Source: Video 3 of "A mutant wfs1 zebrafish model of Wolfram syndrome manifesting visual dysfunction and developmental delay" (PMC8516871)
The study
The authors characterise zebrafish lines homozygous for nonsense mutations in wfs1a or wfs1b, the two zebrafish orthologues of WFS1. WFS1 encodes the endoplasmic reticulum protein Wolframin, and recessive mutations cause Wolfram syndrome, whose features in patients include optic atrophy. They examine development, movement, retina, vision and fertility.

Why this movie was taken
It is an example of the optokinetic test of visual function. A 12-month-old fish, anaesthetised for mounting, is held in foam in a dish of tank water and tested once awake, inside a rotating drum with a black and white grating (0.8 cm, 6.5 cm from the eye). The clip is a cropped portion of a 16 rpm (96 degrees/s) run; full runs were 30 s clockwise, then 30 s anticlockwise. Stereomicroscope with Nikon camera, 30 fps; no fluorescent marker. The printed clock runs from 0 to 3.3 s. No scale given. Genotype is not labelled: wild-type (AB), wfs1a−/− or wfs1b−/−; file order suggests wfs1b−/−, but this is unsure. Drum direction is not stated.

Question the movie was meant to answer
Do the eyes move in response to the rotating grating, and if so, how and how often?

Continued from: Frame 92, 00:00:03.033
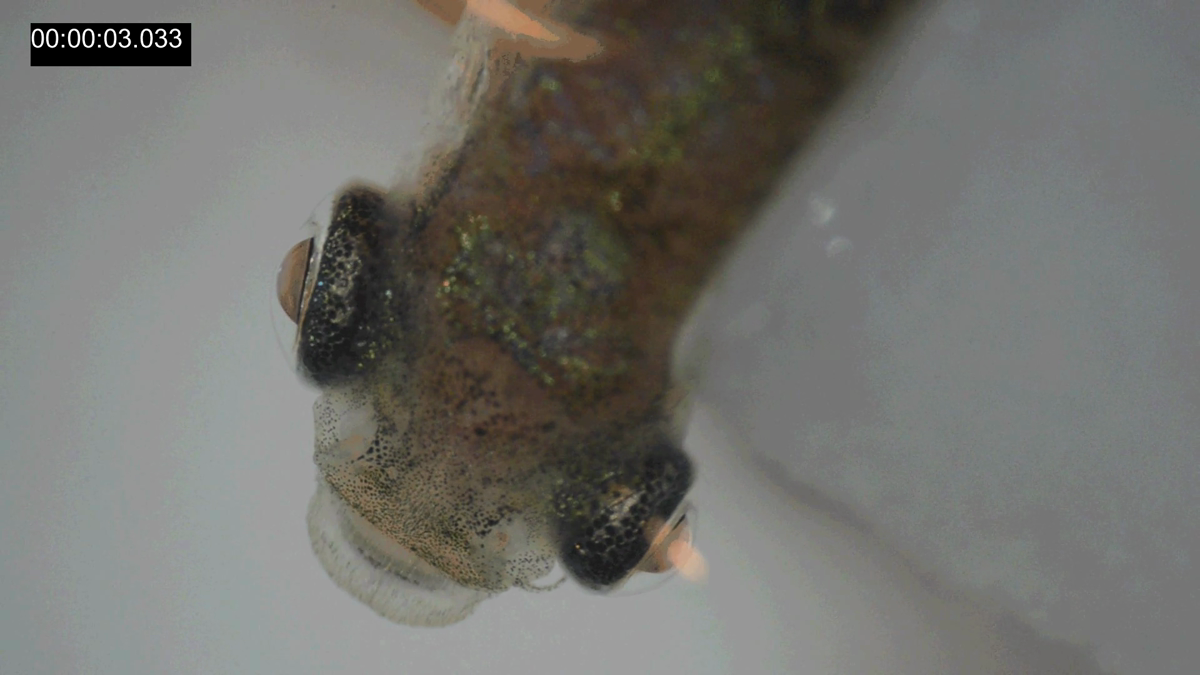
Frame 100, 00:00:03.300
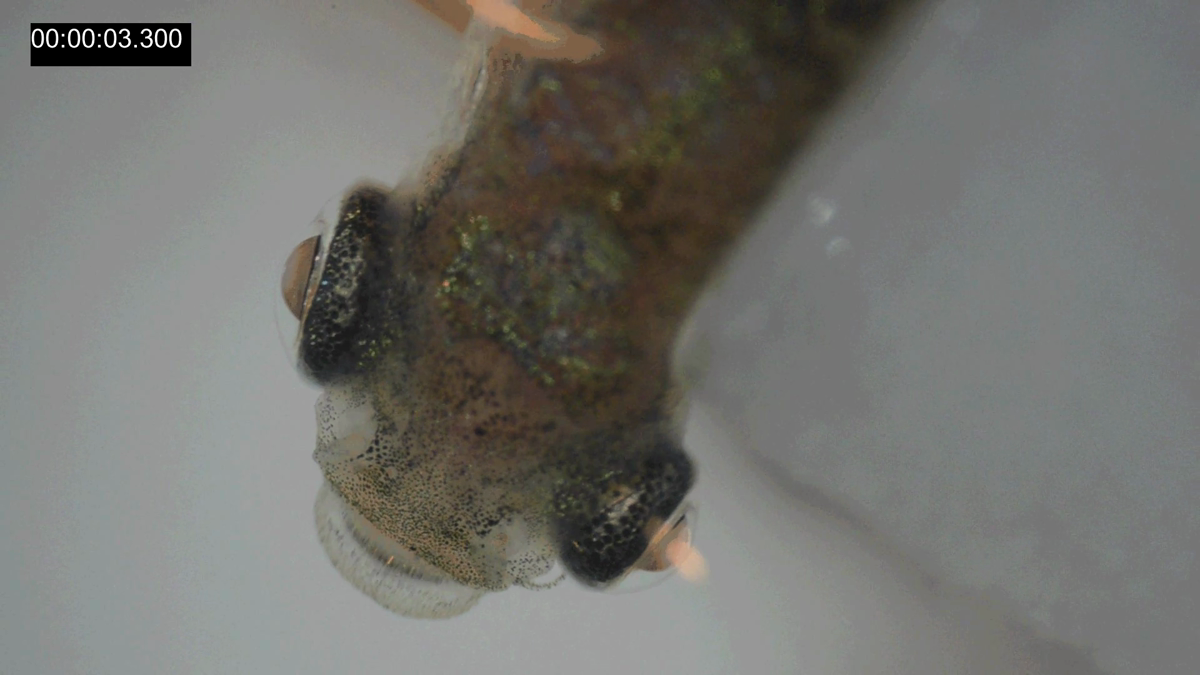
The fish ends the clip in its third slow phase while it keeps breathing. Since 3.03 s the right eye has turned about 3 degrees toward the tail and the left about 2 degrees toward the snout, so the eyes are turning together, probably under the right lateral and left medial recti. The right eye also sits slightly farther in, which is the mouth's mechanical push. The lip slides forward in about 33 ms and draws back over roughly 100 ms, still about five strokes per second.

The drum moved about 26 degrees without a quick reset, giving a gain near 0.1, again higher soon after a reset. Overall, both eyes drift slowly in one sense and jump back in the other twice in 3.3 s, so the fish shows a weak nystagmus and its saccade and oculomotor circuits work. Visual following is the likeliest cause because both resets have the same direction. Recoil or integrator leak probably speeds the start of each slow phase. The low gain cannot be called visual impairment from this clip; slower runs, a known drum direction and genotype controls are needed.

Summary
The optokinetic reflex carries image motion from retina through pretectum to the eye muscles, alternating slow following with quick resets, and both eyes of this fish show that sawtooth. From 0 to about 0.9 s the right eye turns tailward and the left snoutward, by roughly 6 and 4.5 degrees. A quick phase between about 0.90 and 0.97 s throws the right eye 13 degrees toward the snout and the left 8 to 10 toward the tail. A second slow phase lasts until about 2.75 s and ends in another reset of similar size and the same direction; a third is under way at the end. Each slow phase after a reset starts fast and slows down. The eyes turn as a conjugate pair, so the right lateral and left medial recti probably drive the slow phase and their antagonists the quick phase. Breathing, 4.9 strokes per second, adds a mirror-like wobble to both eyes throughout.

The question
Yes, the eyes move in a nystagmus pattern: slow drift one way, quick resets the other. Two resets appear in 3.3 s, at frames 28–30 and 84–85, about 1.85 s apart. Comparing 0.133 with 0.766 s shows drift; 2.4 versus 3.033 s spans a reset. Slow phases average 5 to 7 degrees/s over a whole cycle, a gain of 0.05 to 0.07, rising above 0.1 just after a reset and falling to 0.03 to 0.04 before the next. Their sense is clockwise as viewed, fitting a clockwise drum, but the direction is unstated. Two companion clips of the same test show eight and five resets in 3.3 s, with slow phases of about 50 and 12 to 16 degrees/s in the same sense, so this fish follows least often and most slowly of the three. Genotypes are unlabelled and each clip is one fish, so this is no group result. Adult acuity is about 0.56 to 0.59 cycles per degree (PMC3453526), far finer than these stripes at 7 degrees or more per cycle, so the test probes motion following rather than fine acuity.

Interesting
1. Breathing moves the eyes. Both shift outward as the lower jaw opens and inward as it closes, probably pushed by the cheek skeleton. I am sure of the coupling, less of its cause. Repeating with the extraocular muscles silenced would separate mechanics from neural drive. Eye-movement counts should filter out this rhythm.

2. The slow phase is far slower than the drum. A companion fish follows at about 50 degrees/s, so if drum speed was equal, 96 degrees/s does not by itself rule out brisk following. Weak visual drive, weak motor output, or a leaky hindbrain integrator pulling the eyes back after saccades could each contribute; the slowing within each phase favours some leak or elastic recoil. I favour visual following plus leak, moderately, because both resets go the same way. Reversing the drum should reverse the sawtooth; a stationary or dark drum should abolish following but leave leak. A speed series across genotypes would show whether the gain is abnormal.

3. Breathing is fast and regular, which could reflect recovery from anaesthesia, restraint stress or low oxygen. One companion fish breathes at a similar rate, about 5.3 strokes per second, so it is probably not special to this fish. Measuring it over longer recovery, with controlled oxygen and unrestrained controls, would test the cause.

